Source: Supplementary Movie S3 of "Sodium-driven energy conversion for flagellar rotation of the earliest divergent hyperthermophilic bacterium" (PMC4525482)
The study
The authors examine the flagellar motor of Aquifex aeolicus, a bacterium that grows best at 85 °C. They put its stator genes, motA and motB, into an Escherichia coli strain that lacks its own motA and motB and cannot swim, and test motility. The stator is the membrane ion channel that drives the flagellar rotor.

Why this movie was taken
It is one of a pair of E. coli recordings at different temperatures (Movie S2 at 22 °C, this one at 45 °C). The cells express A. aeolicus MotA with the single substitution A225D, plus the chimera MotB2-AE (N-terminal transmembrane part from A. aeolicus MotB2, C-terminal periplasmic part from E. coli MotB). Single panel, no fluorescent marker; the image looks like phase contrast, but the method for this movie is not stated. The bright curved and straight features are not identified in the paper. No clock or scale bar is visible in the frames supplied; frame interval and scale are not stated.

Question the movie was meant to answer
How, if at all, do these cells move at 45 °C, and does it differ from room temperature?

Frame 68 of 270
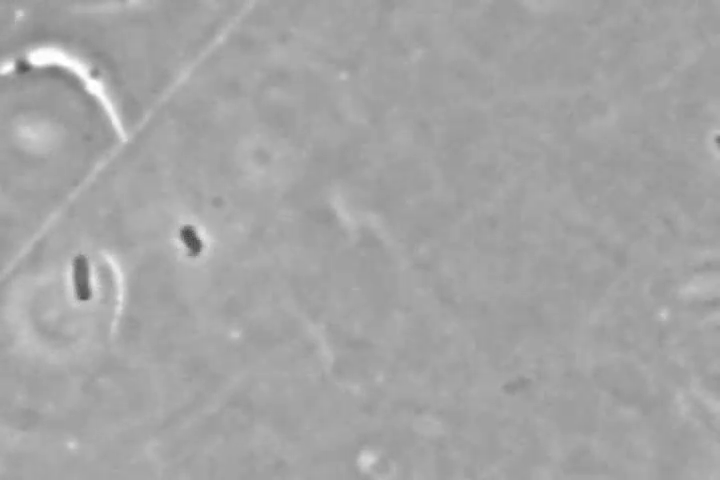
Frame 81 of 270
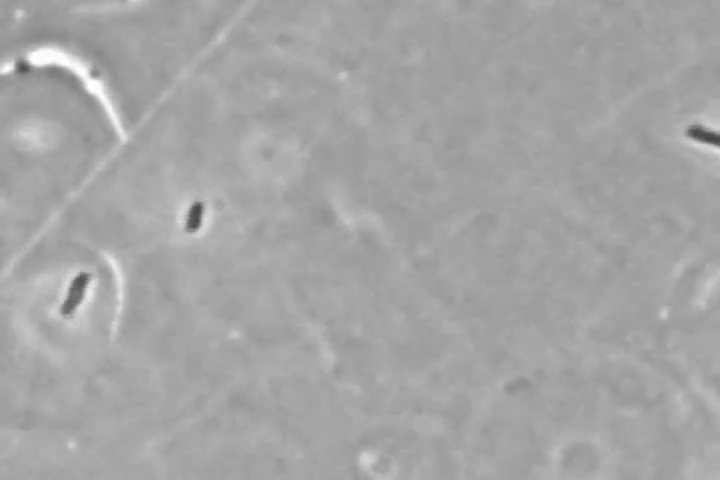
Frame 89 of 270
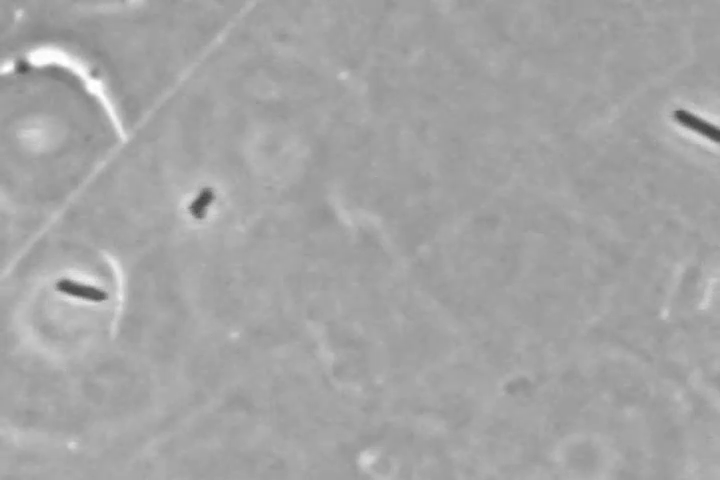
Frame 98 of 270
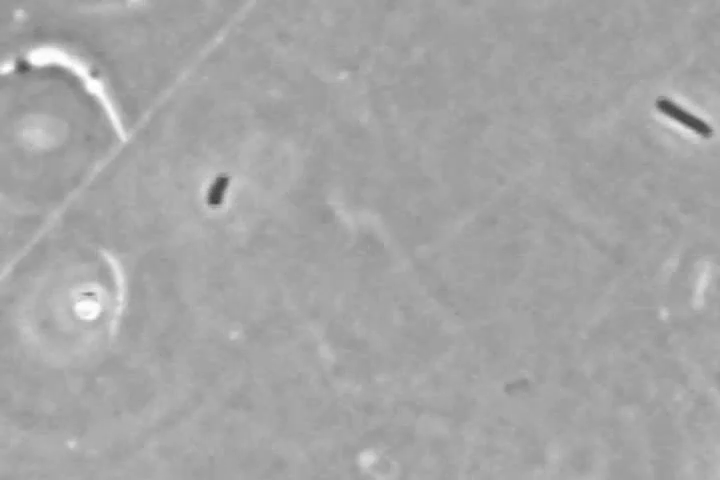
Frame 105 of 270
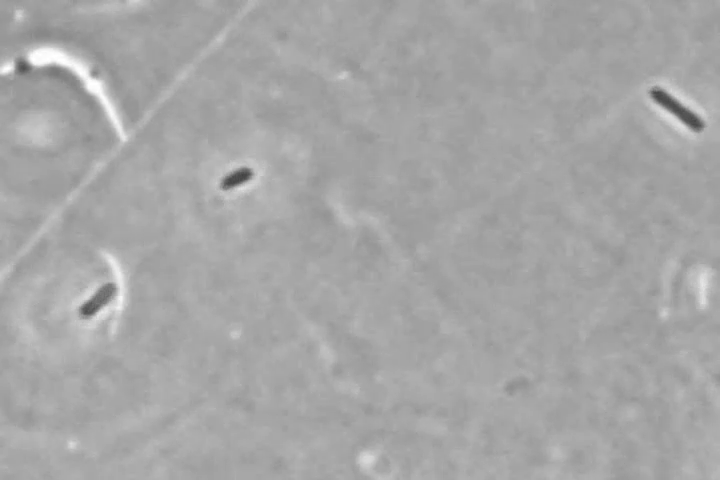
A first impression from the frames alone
One lasting switch from end-over-end rolling to in-plane wobbling movement. Seen: until about frame 70 the shorter cell repeatedly tips end-on, with an eight-to-nine-frame rhythm in the earlier notes. After about frame 77 no sampled frame shows it end-on again; it stays near the focal plane for about 200 frames, wobbles about every three to four frames and moves roughly twice as fast. Inference: this looks like a change of state, not random variation. Candidates are flagella gathering into a working bundle, more stators engaging, or the cell becoming confined near a surface. Known: stators exchange dynamically in E. coli, and swimmers near a wall tend to align with it. The movie cannot choose between these.

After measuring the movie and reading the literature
Slow cell steadies its wobble and speeds up
In one of the eight cells tracked, a weakly powered bacterium stopped swinging its body through a wide cone within about twenty frames, then wobbled slightly but about three times as fast and for a while swam about twice as fast; the cause cannot be seen.

The bacterium here swims on borrowed motor parts that work poorly. The first reader saw the shorter cell stop tipping end-on near frame 70 and move differently afterwards. Tracking every frame confirms it, for 1 of 8 cells followed in two movies. The cell turned end-on nine times in frames 10-70, with tilts fading to frame 78, and never in frames 80-270. Tilt and speed, analysed separately, break at frames 76 and 75.

Three things changed together: the cone swept by the body shrank to a wobble of about 18 degrees, the interval fell from 8.5 to 2.95 frames, and speed roughly doubled. Two corrections are needed. The first motion is a wide tilted cone rather than end-over-end rolling. And the speed gain fades by frames 190-230, while the quick narrow wobble lasts. That wobble is close to the sampling limit, so its absolute rate is less secure than the change.

The cause is not visible, and no test of it was possible. Alignment with glass can remove tilt, and other cells flatten as well: without a faster rhythm in the S3 bottom-left cell, with a slower one in the S2 bottom cell, and with slightly faster jitter in two nearly immobile S2 cells. The short cell's path bent at much the same rate just before and just after the switch, so nothing marks arrival at a wall then. Narrowing the cone lowers drag; depending on the assumed starting angle this allows 1.35-2.5-fold faster rotation at constant torque, so I cannot say whether motor drive also rose.

The reading I prefer, at about 50%, is that scattered flagella gathered into a better aligned bundle. Simulations comparing bundled with unbundled cells report the same trio: half the wobble angle, 1.5-fold faster wobble, about 50-60% faster swimming. Against it, a simulation of E. coli finds bundles tightening with torque but wobble growing with torque, and hook mutants with unstable bundles rotate faster, not slower.

The source paper says only that these cells are slow, mostly jiggle, and are little affected by temperature; its swimming figure averages displacement over cells. The switch is not described.

So the observation is real and absent from the paper, but it is one event in one cell, not repeated in Movie S2, and fits known bundle mechanics. Its value is as a lead. Labelled filaments at high frame rate, with height measured, would decide.

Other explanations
1. Alignment with a glass wall as main cause, about 25%. FOR: the cell stays in focus; its path bends clockwise by about 258 deg over frames 79-269, as expected near glass; the S3 bottom-left cell and slow S2 cells (top, right) flatten too. AGAINST: the bending does not change at the switch. From the headings in a check it was 0.4-0.8 deg/frame before, 0.66 over frames 79-149, and 2.6 only at 169-229 (my earlier draft gave 1 deg/frame before, which was too high). The bottom-left cell flattened with no rate rise (0.188 to 0.179), and the S2 bottom cell slowed (0.166 to 0.137). But S2 top rose 0.056 to 0.073 and S2 right 0.051 to 0.064 on flattening, a small rise in nearly immobile cells that favours this rival a little. That wall drag should not quicken rotation is inference.
2. Stator recruitment or other gain in motor drive alone, about 15%. FOR: the rate rises more than most of the drag estimates. AGAINST: it gives no direct reason for the cone to narrow. Not separable here.
3. Chance, tilt of the cone axis alone, or aliasing, about 10%. AGAINST: 9 end-on events before and 0 in 191 frames after; the measured rhythm shortens through 8, 6, 3.
4. A motor reversal reshuffling filaments: RP6894 is RP437 delta-motAB, so switching is probably possible; a route into the best explanation, not tested.

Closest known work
Nearest: PMC7940165 (opened, passages): simulated Bacillus-like cells; clear bundles give smaller wobble angle, faster wobble and faster swimming. Same trio; differs in being simulation, steady-state comparison between cells, another shape. Left as new: a passage between such states in one real cell, n=1, if the bundle reading is right. PMC12173490 (opened): simulated E. coli, bundle tightening with torque, but wobble grows with torque. PMC9251625 (opened): speed anticorrelates with wobble angle in real bacteria, across media. PMC6126814 (opened): unstable bundles lower speed but raise body rotation, the opposite sign for rotation. PMC7326100 (opened): delta-cheY E. coli filaments unbundle and re-bundle when jammed. PMC3917375 (opened): runs about 10 Hz body rotation, tumbles erratic. PMC3747275 (abstract only): torque mismatch causes slippage and unbundling.

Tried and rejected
Field-by-field angle to resolve aliasing: no usable sub-frame motion. Circle fit to the late path: residual 26 px for radius 70, not a clean circle. Rate rise with loss of tilt in other cells: absent in S3 bottom-left and S2 bottom, slight in S2 top and right. Detector check: it finds known tilt in the S3 long and S2 top cells, but those flags mix tilt with defocus and S2 right's tilt (core up to +21) is not flagged end-on, so they are not used as counts. Not run: 3D cone fit, significance test of the change point. Absolute speed and Hz not given: no scale or clock.

